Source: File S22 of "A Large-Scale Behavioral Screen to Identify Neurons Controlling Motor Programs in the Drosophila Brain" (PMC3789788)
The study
The authors cross many Gal4 lines, each with fairly limited expression in the brain, to flies carrying a temperature-gated ion channel (cold-activated TRPM8 or heat-activated TrpA1). They change the temperature to excite the Gal4-expressing cells and watch what freely moving adult flies do.

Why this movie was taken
It is one of two movies cited for the line NP883 crossed to UAS-TrpA1 (NP883-Gal4/UAS-TrpA1). It is a close-up colour view of one adult fly, without fluorescent markers; colours are only those of the fly and the lighting. In the TrpA1 screen, flies were reared at 21°C, where the channel should be inactive, and tested at 31°C in a small chamber 4 mm high. The exact temperature, any temperature change during the clip, and the fly's sex and feeding state are not given in the text available. Videos were acquired at 15 or 30 frames per second; which applies here is not stated. No clock or scale bar is visible in the frames supplied.

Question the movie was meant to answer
What movements, if any, does a fly make when its NP883 neurons carry the heat-activated channel, and are they coordinated or repeated?

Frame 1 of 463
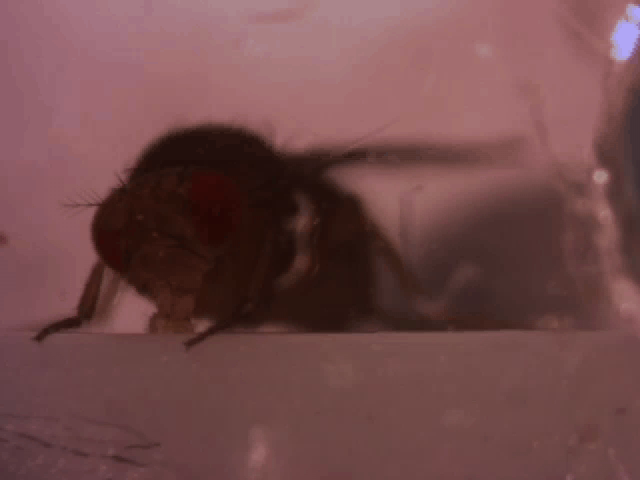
The fly is standing with its proboscis extended to the floor, the posture of a feeding fly. Its forelegs are planted in front, its head faces us tipped downward, and the pale mouthparts reach from the lower face to the surface, where the labellum at their tip appears to rest. The wing lies back along the body, so nothing suggests flight or escape.

Normally, sugar sensed by taste neurons on the legs and labellum drives circuits in the subesophageal zone, the brain's feeding centre. Motor neurons there make muscles lift the rostrum, unfold the haustellum, open the labellar lobes and pump fluid through the cibarium, with hunger setting how readily this happens. TrpA1 offers a way past the sensory step: when warm, this cation channel depolarizes whichever NP883 neurons express it. In related work, NP883 includes a pair of subesophageal interneurons, called Fdg, that can command feeding movements; the line also labels other cells.

One frame cannot tell whether this extension is held, is part of a cycle, or is ordinary tasting of something on the floor. The channel is probably active if the fly is at 31°C, but the temperature is not shown. Repeated, ordered extension and retraction would point to a driven motor program.

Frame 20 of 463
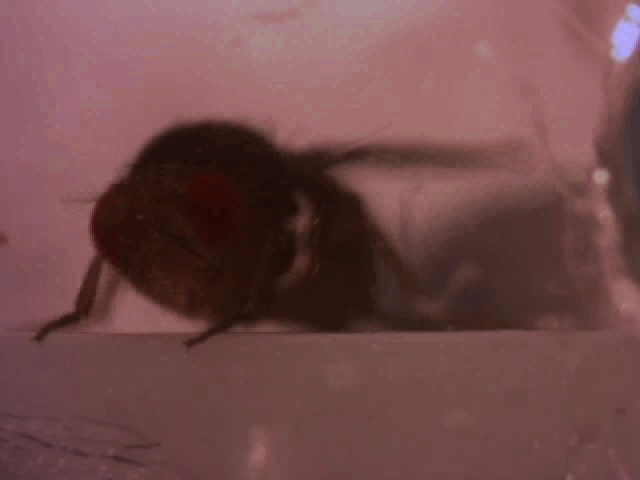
The fly now pulls in its proboscis: after staying extended with the labellum at the floor, it narrows the tip and withdraws it within about three frames, roughly 0.1 or 0.2 s at the two possible frame rates. The lower face closes to a smooth outline with a clear gap above the floor. Both forelegs stay planted, but the head and thorax rise a little in the same frames. So the fly lifts its body slightly as it folds the mouthparts, without stepping or rearing away.

Extension is therefore not locked. Such a quick withdrawal probably means that motor neurons to the proboscis retractors fire as drive to the extensors falls, folding haustellum and rostrum under the head, while legs or neck raise the head. If warmth is steadily depolarizing the NP883 neurons, downstream feeding circuits could be turning that constant drive into alternating phases. A normal end to tasting would look the same; one retraction is only half a cycle, so re-extension is the test.

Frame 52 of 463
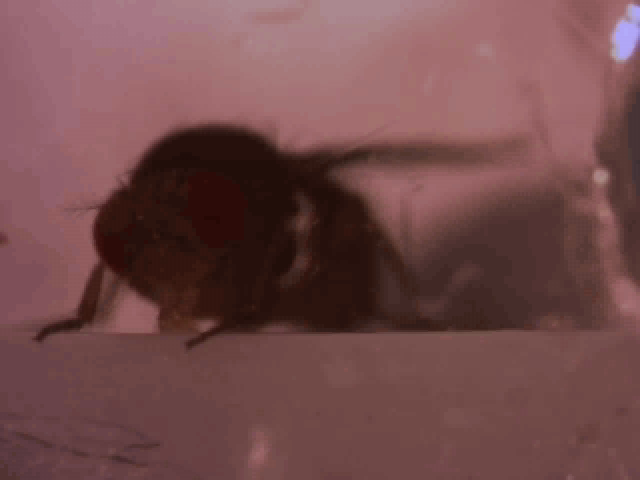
The fly re-extends its proboscis, completing the cycle that the withdrawal began. The mouthparts are already out and nearly at the floor within five frames of the retracted view (at most about 0.17 or 0.33 s), then stay down through the current frame. Retraction is therefore a brief interruption of a much longer extended phase. The forelegs remain planted throughout, so the movement is still largely confined to the mouthparts.

Motor neurons probably lift the rostrum and unfold the haustellum again, while retractor drive falls. The tip broadens against the floor, suggesting that the labellar lobes spread on contact, then looks narrower now, perhaps as they begin to close or lift. That order, reach, spread, hold, resembles coordinated feeding rather than a twitch.

This supports NP883 activation engaging a feeding program, but one cycle does not establish rhythm. Something tasty on the floor could produce the same sequence, and neither cibarial pumping nor swallowing can be seen.

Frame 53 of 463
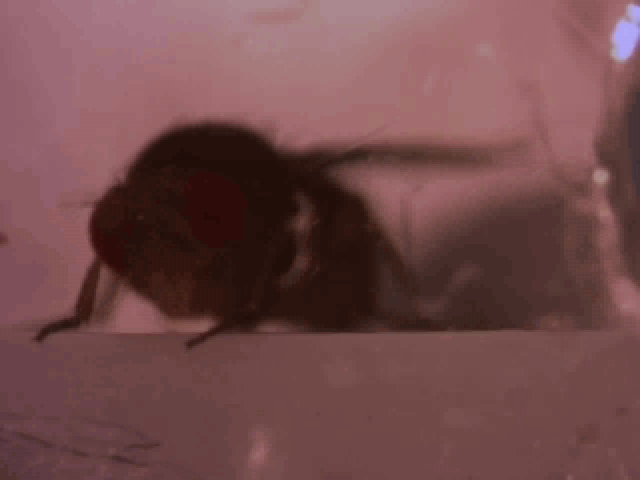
The fly pulls its proboscis in a second time, so the movement now recurs. The labellum is still at the floor in the previous frame; one frame later (about 0.03 or 0.07 s) the haustellum and labellum are tucked up, leaving a smooth lower face and a clear gap beneath. This supports the earlier suspicion that the narrowing tip was starting to lift. The forelegs stay planted and the head moves only slightly, so the mouthparts still do most of the work.

Such an abrupt switch probably reflects a burst to the retractor muscles as extensor drive stops, perhaps helped by elastic recoil, rather than gradual fatigue of the extensors. The two withdrawals are about 33 frames apart, roughly 1.1 or 2.2 s. A feeding circuit under steady NP883 drive could set that pace through its own dynamics or through feedback from the mouthparts. Still, one interval cannot show regularity, and repeated tasting of food remains possible.

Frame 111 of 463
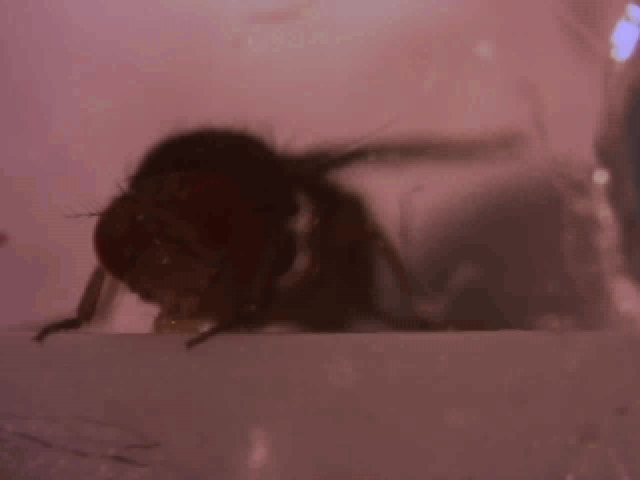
The fly adds another complete proboscis cycle in this interval. After the second withdrawal the tip re-emerges within one frame and is on the floor within two (about 0.07 or 0.13 s). Contact lasts some 23 frames (0.8 or 1.5 s), then the mouthparts tuck up again for about three frames and return, and the labellum stays on the floor for the last 30 or so frames. Withdrawals remain brief gaps in a mostly extended state, as expected if feeding drive is sustained and retractor activity only interrupts it.

The forelegs stay planted, but the head and thorax rise with the withdrawal and sink gradually during the contact that follows. The fly is probably leaning into contact each time and lifting as it folds the mouthparts, so a small postural movement accompanies the mouthpart cycle.

The onsets so far are about 33 and then 25 frames apart. Three retractions, each followed by return to the floor, favour a repeated, coordinated feeding program, but intervals this few and unequal do not make a rhythm, and food on the floor could still contribute.

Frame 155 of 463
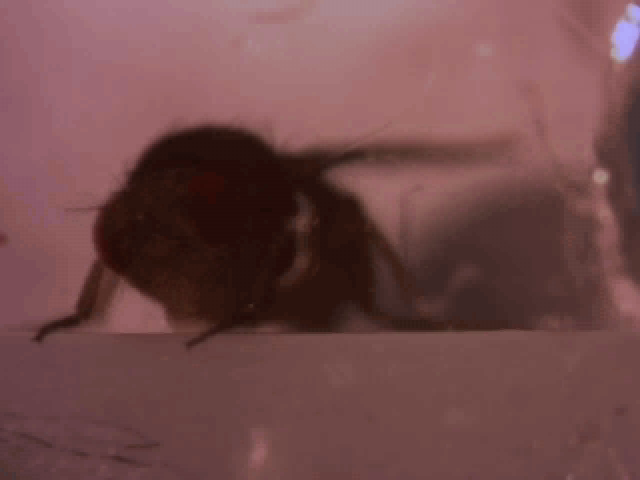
The fly keeps its labellum on the floor for most of this interval, completing a contact phase of about 71 frames (2.4 or 4.7 s), then withdraws the proboscis a fourth time and is now putting it out again. The tip narrows for a frame or two, the mouthparts leave the floor in a single frame, and the lower face stays closed for about three frames (0.1 or 0.2 s). The narrow, blurred tip now is the returning proboscis. Both forelegs stay planted while the head and thorax rise a little.

The labellar lobes probably close as retractor motor neurons begin to fold the haustellum and rostrum, then extensor motor neurons unfold them again. The withdrawal is about as short as the earlier ones, whereas the contact before it was some three times longer than the last full contact phase. So the retraction is the more stereotyped part and the fly varies how long it stays down.

This fits sustained feeding drive broken by brief retractor bursts at irregular times. Food on the floor would also favour long contact.

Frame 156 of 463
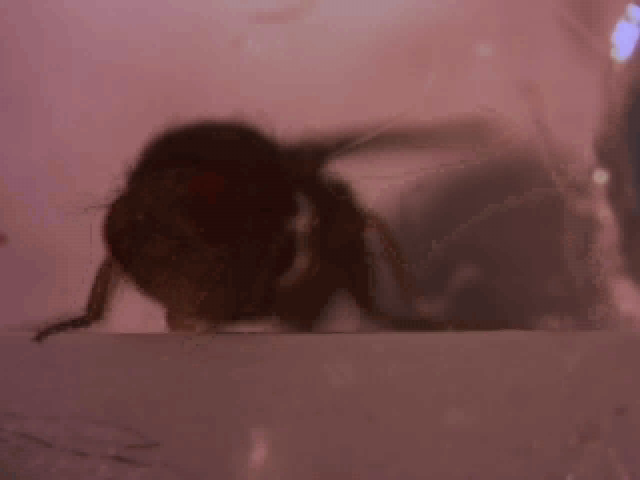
The fly now shifts its whole body as the proboscis reaches the floor again, its first visible step. Within one frame, the foreleg beside the proboscis leaves its foothold and is lost against the dark underside, so it was probably lifted or drawn in. The other foreleg stays planted as the head moves slightly sideways, the thorax rises, the wing tilts up and the blurred abdomen appears higher or swung outward. A shift this sudden could be a quick step or a few missing frames.

The tip of the proboscis is now at or almost at the floor, completing the re-extension that was under way a frame ago. Leg motor circuits in the ventral nerve cord are probably redistributing weight just as extensor drive brings the mouthparts back into contact. Feeding drive evidently does not immobilize the legs. The shift could be ordinary repositioning or come from other NP883 cells, and a single step cannot tell which.

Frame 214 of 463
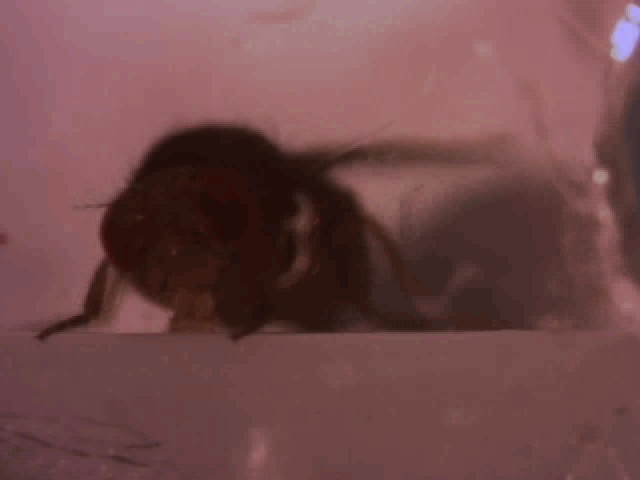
The fly steps repeatedly with the foreleg beside the proboscis, then settles into feeding posture. The foot is down one frame later at a new foothold, but over about 28 frames (0.9 or 1.9 s) it shifts, lifts and is replaced several more times, ending farther from the mouthparts, while the other foreleg stays planted.

The proboscis cycles twice during this bout. About six frames in, the tip narrows and eases just off the floor for two frames, probably a partial lift. Some ten frames later the fly withdraws the proboscis fully for two frames as the foot swings to a new place and the thorax rises more than in any earlier withdrawal. Contact returns within another two frames and then holds for the rest of the interval, nearly 40 frames, through one more lift of the foot, while head and thorax sink slowly.

Proboscis and leg circuits thus act together, arguing against indiscriminate muscle activation. Withdrawals come close together while the foot moves and stop once it is settled. Moving the foot may disturb the mouthparts, or the fly may be choosing a new spot. Sustained NP883 drive and real feeding both fit the long contact that follows.

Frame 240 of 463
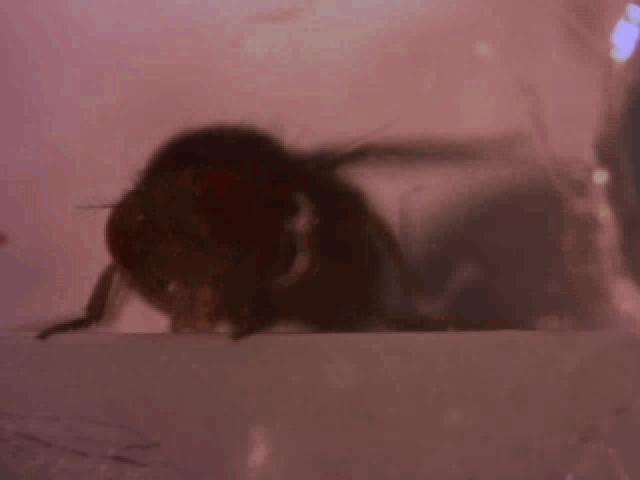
The fly holds its proboscis against the floor without a break through this interval, about 0.9 or 1.7 s, with the labellar lobes broad at the surface and both forelegs planted. The head and thorax sink slowly through most of it, so the fly is probably leaning farther onto its mouthparts. Even a withdrawal lasting only two or three frames would have shown, so this is one sustained contact phase.

Holding this posture probably needs continuing drive to the proboscis extensors, and perhaps to the muscles that keep the lobes apart, while the retractors stay quiet. At the end the mouthparts catch more light and the thorax rises very slightly, so the fly may be starting to change the angle of its rostrum or body, but the tip has not lifted.

If NP883 activity is driving this, it is not producing withdrawals at a fixed short interval. Long contact is equally expected of a fly drinking from the floor, and any pumping is internal and unseen.

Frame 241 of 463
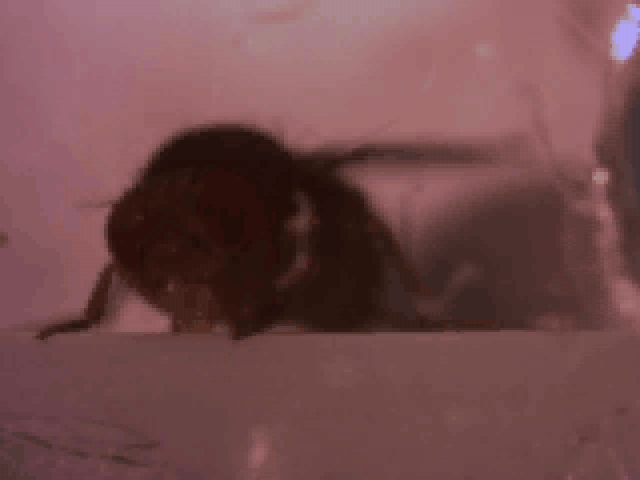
The fly keeps feeding posture with almost no change: the labellum stays broad on the floor, both forelegs hold their footing, and the head, wing and abdomen keep their positions. The face and flank differ mostly in shading and coarseness, which fits image compression better than movement. The slight rise of the thorax begun in the last few frames has grown by too little to count as a new movement, so no change of rostrum angle follows from it yet.

One frame lasts only about 0.03 or 0.07 s, yet the second withdrawal was completed in a single frame step, so a retractor burst could have shown here and did not. Extensor drive to the proboscis is probably still holding the mouthparts down, whether it comes from warmed NP883 neurons or from taste of something on the floor. This slightly lengthens the contact phase but says nothing new about rhythm or swallowing.

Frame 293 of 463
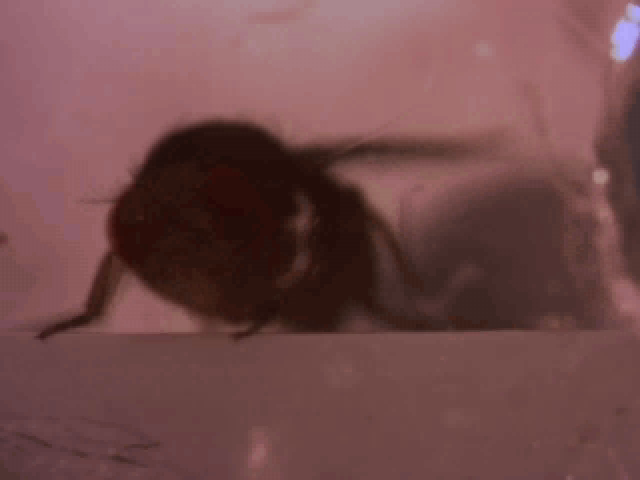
The fly withdraws its proboscis again, its sixth full retraction. It keeps the labellum on the floor without a break until four frames ago, ending the longest contact phase so far, about 114 frames (3.8 or 7.6 s). The mouthparts then leave the floor within one frame and have stayed up since, with a smooth lower face and a gap beneath. The head and thorax, which had sunk slowly during the contact, rise sharply over about two frames while both forefeet keep their footholds, so the legs or neck probably help lift the mouthparts clear as retractor motor neurons fold rostrum and haustellum.

That the fly can still retract after such long contact argues against extensors locked by constant excitation. The same coordinated act recurs, as expected if NP883 activity engages a feeding program that downstream circuits interrupt. Full withdrawals have begun about 33, 25, 74, 21 and now 117 frames apart, so this is repetition without a fixed beat. Ending a bout of real feeding would look the same.

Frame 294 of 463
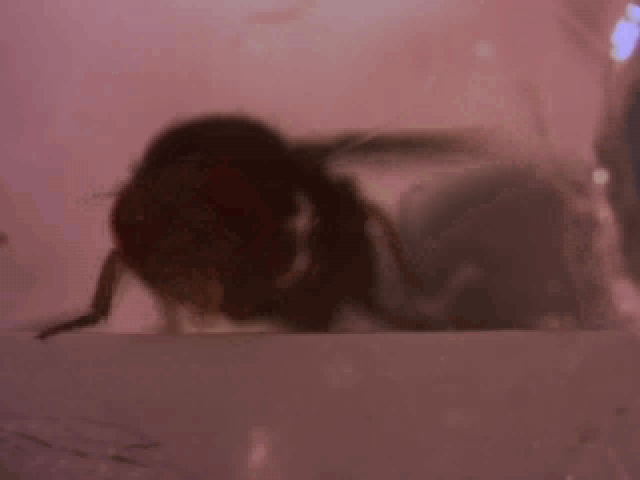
The fly lifts the foreleg beside the proboscis while the mouthparts are still off the floor, so a step is combined with a withdrawal. Within one frame (about 0.03 or 0.07 s) that leg loses its foothold, the thorax rises further and the wing tilts up, while the other foreleg stays planted. A narrow, pale column now reaches from the lower face to the floor, to one side of the mouthparts. It is probably the foreleg in mid-swing. The mouthparts themselves show as a short stub below the face, still clear of the floor, perhaps starting to re-extend.

This resembles the stepping that began at frame 156, so leg repositioning again accompanies a proboscis cycle. Thoracic leg circuits are probably redistributing weight while the feeding muscles switch from retraction to extension. With the proboscis not bearing on the floor, the fly may find it easier to move that foot.

The withdrawal has lasted about five frames, among the longer ones. A jump this abrupt could include missing frames, so its speed is uncertain. Recurrence supports a driven program, though a hungry fly sampling a new spot would also step and re-extend.

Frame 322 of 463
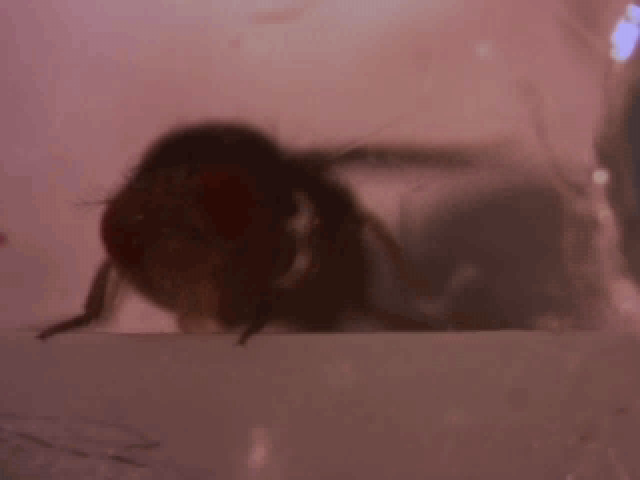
The fly resumes feeding contact and puts its foot back, but withdraws its mouthparts once more before settling. The labellum reaches the floor one frame after the last view, and the foreleg is planted about two frames later. Contact lasts only about five frames (0.2 or 0.3 s). Then the proboscis leaves the floor, the lower face closes with a gap beneath, and the tip is back down four frames after it left. It broadens there and stays on the floor while head and thorax sink. In the last frame or two the body begins to rise and the tip looks paler and narrower, so another lift may be starting.

This is a full withdrawal, following closely on the one that accompanied the step. The stepping bout after frame 156 also brought closely spaced proboscis movements, so leg and proboscis circuits probably interact when the fly shifts its stance. That suits a driven feeding program, but also a fly sampling food at a slightly new spot.

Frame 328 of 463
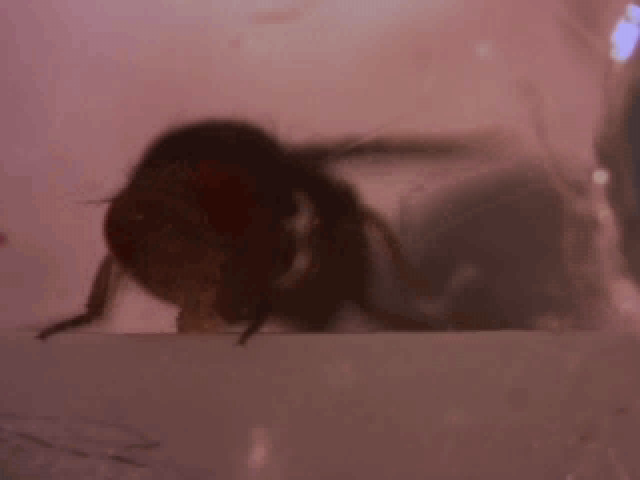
The fly completes a whole proboscis cycle without taking a step. The labellum leaves the floor within one frame, the lower face stays closed for about three frames, then the tip reappears partway down and touches the floor a frame later. Contact is restored within five frames, about 0.17 or 0.33 s, and the tip ends slightly flared. Both forefeet hold, while the head and thorax rise a little.

Withdrawal is abrupt and return takes about two frames, as expected if a short retractor burst folds rostrum and haustellum before extensor motor neurons unfold them. Such ordered antagonists, working with planted legs, fit a feeding motor program driven by NP883 neurons better than a twitch or tonic contraction, though food could also trigger it.

The earlier withdrawals were nearly as brief, about two to five frames, while the contact between them ranged from about five to 114 frames. The program therefore seems to vary mainly in how long contact is held.

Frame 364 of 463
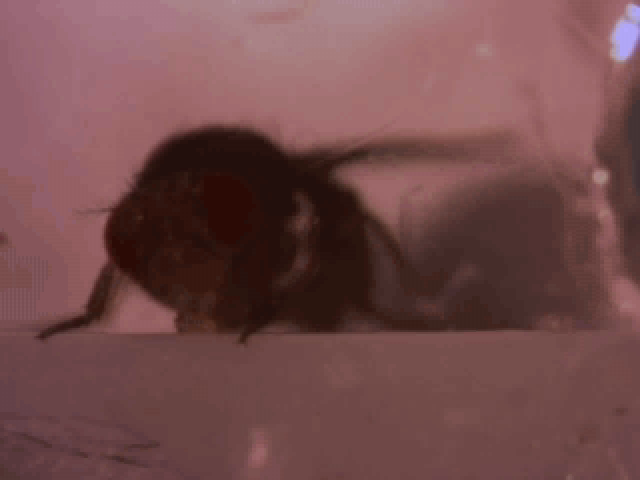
The fly settles into feeding contact again, easing its head and thorax down over the first 20 or so frames (about 0.7 or 1.3 s) and then holding them low. Both forelegs keep their footholds, and the labellum stays on the floor, with a flared tip, without a break. The visible length of proboscis shortens as the body drops, so the fly is probably leaning onto its mouthparts rather than starting to retract them.

This reverses the small rise that accompanied the last withdrawal. The earlier cycles also paired a rise with withdrawal and sinking with renewed contact. Leg and neck motor neurons therefore probably follow the proboscis cycle, slowly restoring height after each fast mouthpart movement. That looks like whole-body feeding posture rather than isolated proboscis twitching, whether NP883 activity or food drives it.

The contact has lasted about 38 frames (1.3 or 2.5 s), with no withdrawal however brief.

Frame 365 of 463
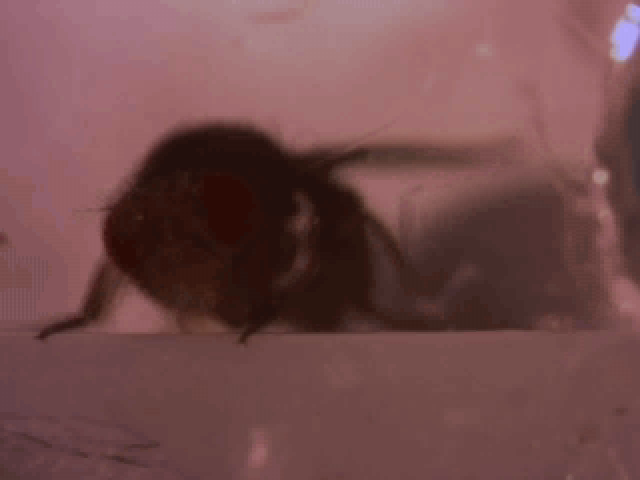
The fly breaks its settled contact and is probably starting another withdrawal. In one frame (about 0.03 or 0.07 s) the broad, sharply outlined labellum gives way to a pale, blurred column between face and floor, while the head and thorax rise slightly and both forefeet stay planted. The blur may be the mouthparts caught in motion, so a full retraction is not yet shown.

Retractor motor neurons are probably firing as extensor drive falls, with the labellar lobes closing or lifting. The rise coincides with the mouthpart change, whereas the preceding descent took about 18 frames, so the legs or neck seem to join the fast upward phase and not merely follow it, as I suggested at frame 364. Losing proboscis support should not raise the body, so active lifting is likely, although extensors pushing against the floor could also raise it.

This recurrence of mouthpart change with a rise supports a coordinated feeding program, but food could still trigger it.

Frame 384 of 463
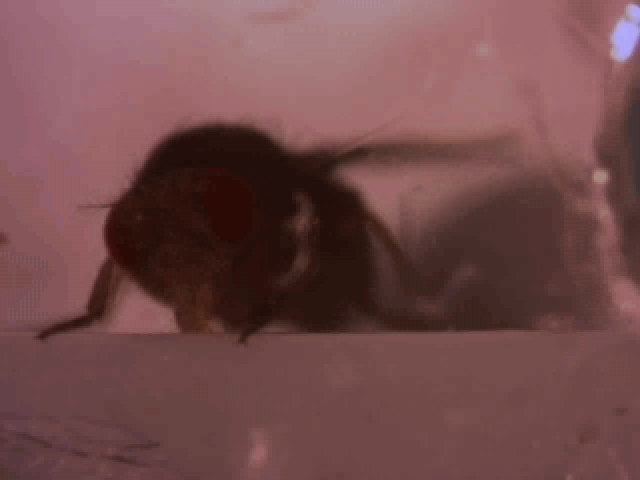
The fly puts its labellum back on the floor and spreads it there, so the break in contact at the last frame was brief. For two frames the broad tip is gone from the floor and only a narrow, pale blur remains beneath a smooth lower face, which confirms a lift though perhaps not a complete fold. Three frames after the last view the mouthparts form a narrow, smooth column at or just above the floor, and by six frames (about 0.2 or 0.4 s) the tip is broad and flared. It stays down and flared until the end. Both forefeet hold their places. Extensor motor neurons probably unfold the haustellum first, with the labellar lobes opening on or near contact, the same reach-then-spread order as in the first cycle.

The tip is now slightly narrower while still down, which probably means the lobes are closing. A similar narrowing came in the last frame or two before several earlier withdrawals, including those at 53, 152 and 323, so another retraction is likely. Lobe movement may thus be an early step within the program. Repeated opening and closing would also suit a fly sampling or drinking from the floor.

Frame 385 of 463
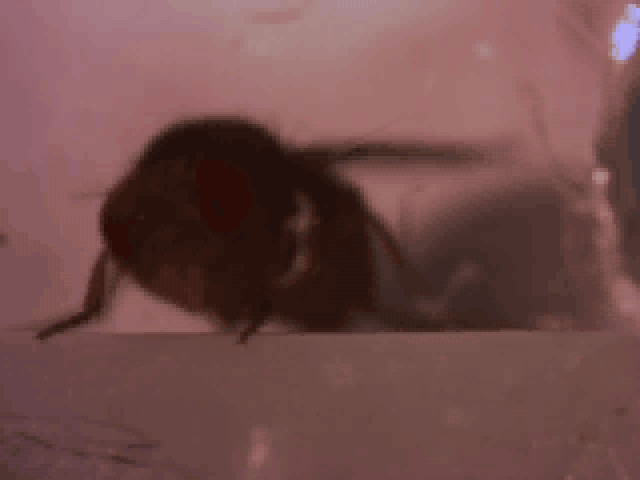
The fly withdraws its proboscis, so the narrowing of the labellum one frame ago did lead to a retraction. Within one frame (about 0.03 or 0.07 s) the mouthparts leave the floor and fold under the head, leaving a smooth lower face with a clear gap below, while both forefeet hold their places. The tip also narrowed in the last frame or two before the withdrawals at 20, 53, 78, 152 and 323, which suggests that closing the labellum is usually the first part of lifting off. It is not obligatory, since the tip was still broad one frame before the lift at 365.

The head rises more than the thorax and the wing hardly moves, so neck muscles are probably helping to lift the mouthparts clear, with a smaller push from the legs. This pairing of fast retraction with a rise keeps recurring, as expected if feeding circuits downstream of NP883 neurons recruit proboscis, neck and legs together. Contact had lasted only about 16 frames, against 38 for the phase before it, so the spacing is irregular, and food could drive the same sequence.

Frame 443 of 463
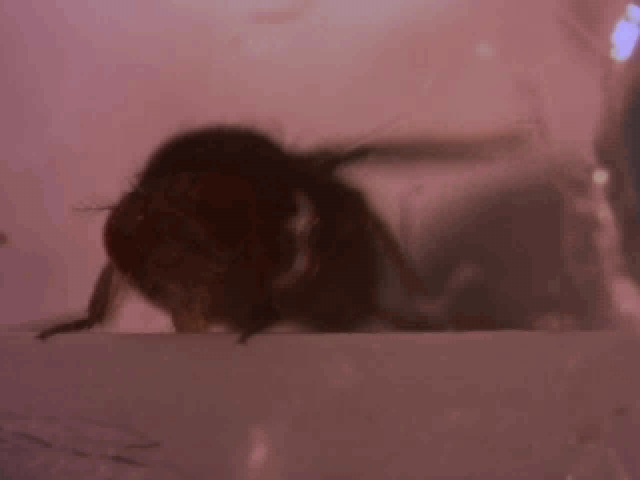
The fly makes two quick proboscis cycles and then settles into long contact. The mouthparts stay tucked up for about three frames, come down for only five (0.2 or 0.3 s), and are withdrawn again for about four before returning. From then on the labellum stays on the floor without a break for the remaining 47 frames (1.6 or 3.1 s). The two withdrawals begin only eight frames apart, the closest pair so far, and both come without a step. Feeding circuits can therefore repeat the retraction quickly, and the length of contact, not of withdrawal, is what varies most.

The head and thorax stay raised through both short cycles and reach their low position only after about 15 frames of lasting contact, with both forefeet planted. That is the same slow settling as after frame 328, and suggests that the fly leans in only once contact is held.

The tip is now narrower while still down, so the lobes are probably closing. That may precede another withdrawal, but none is visible yet, and food remains an alternative trigger.

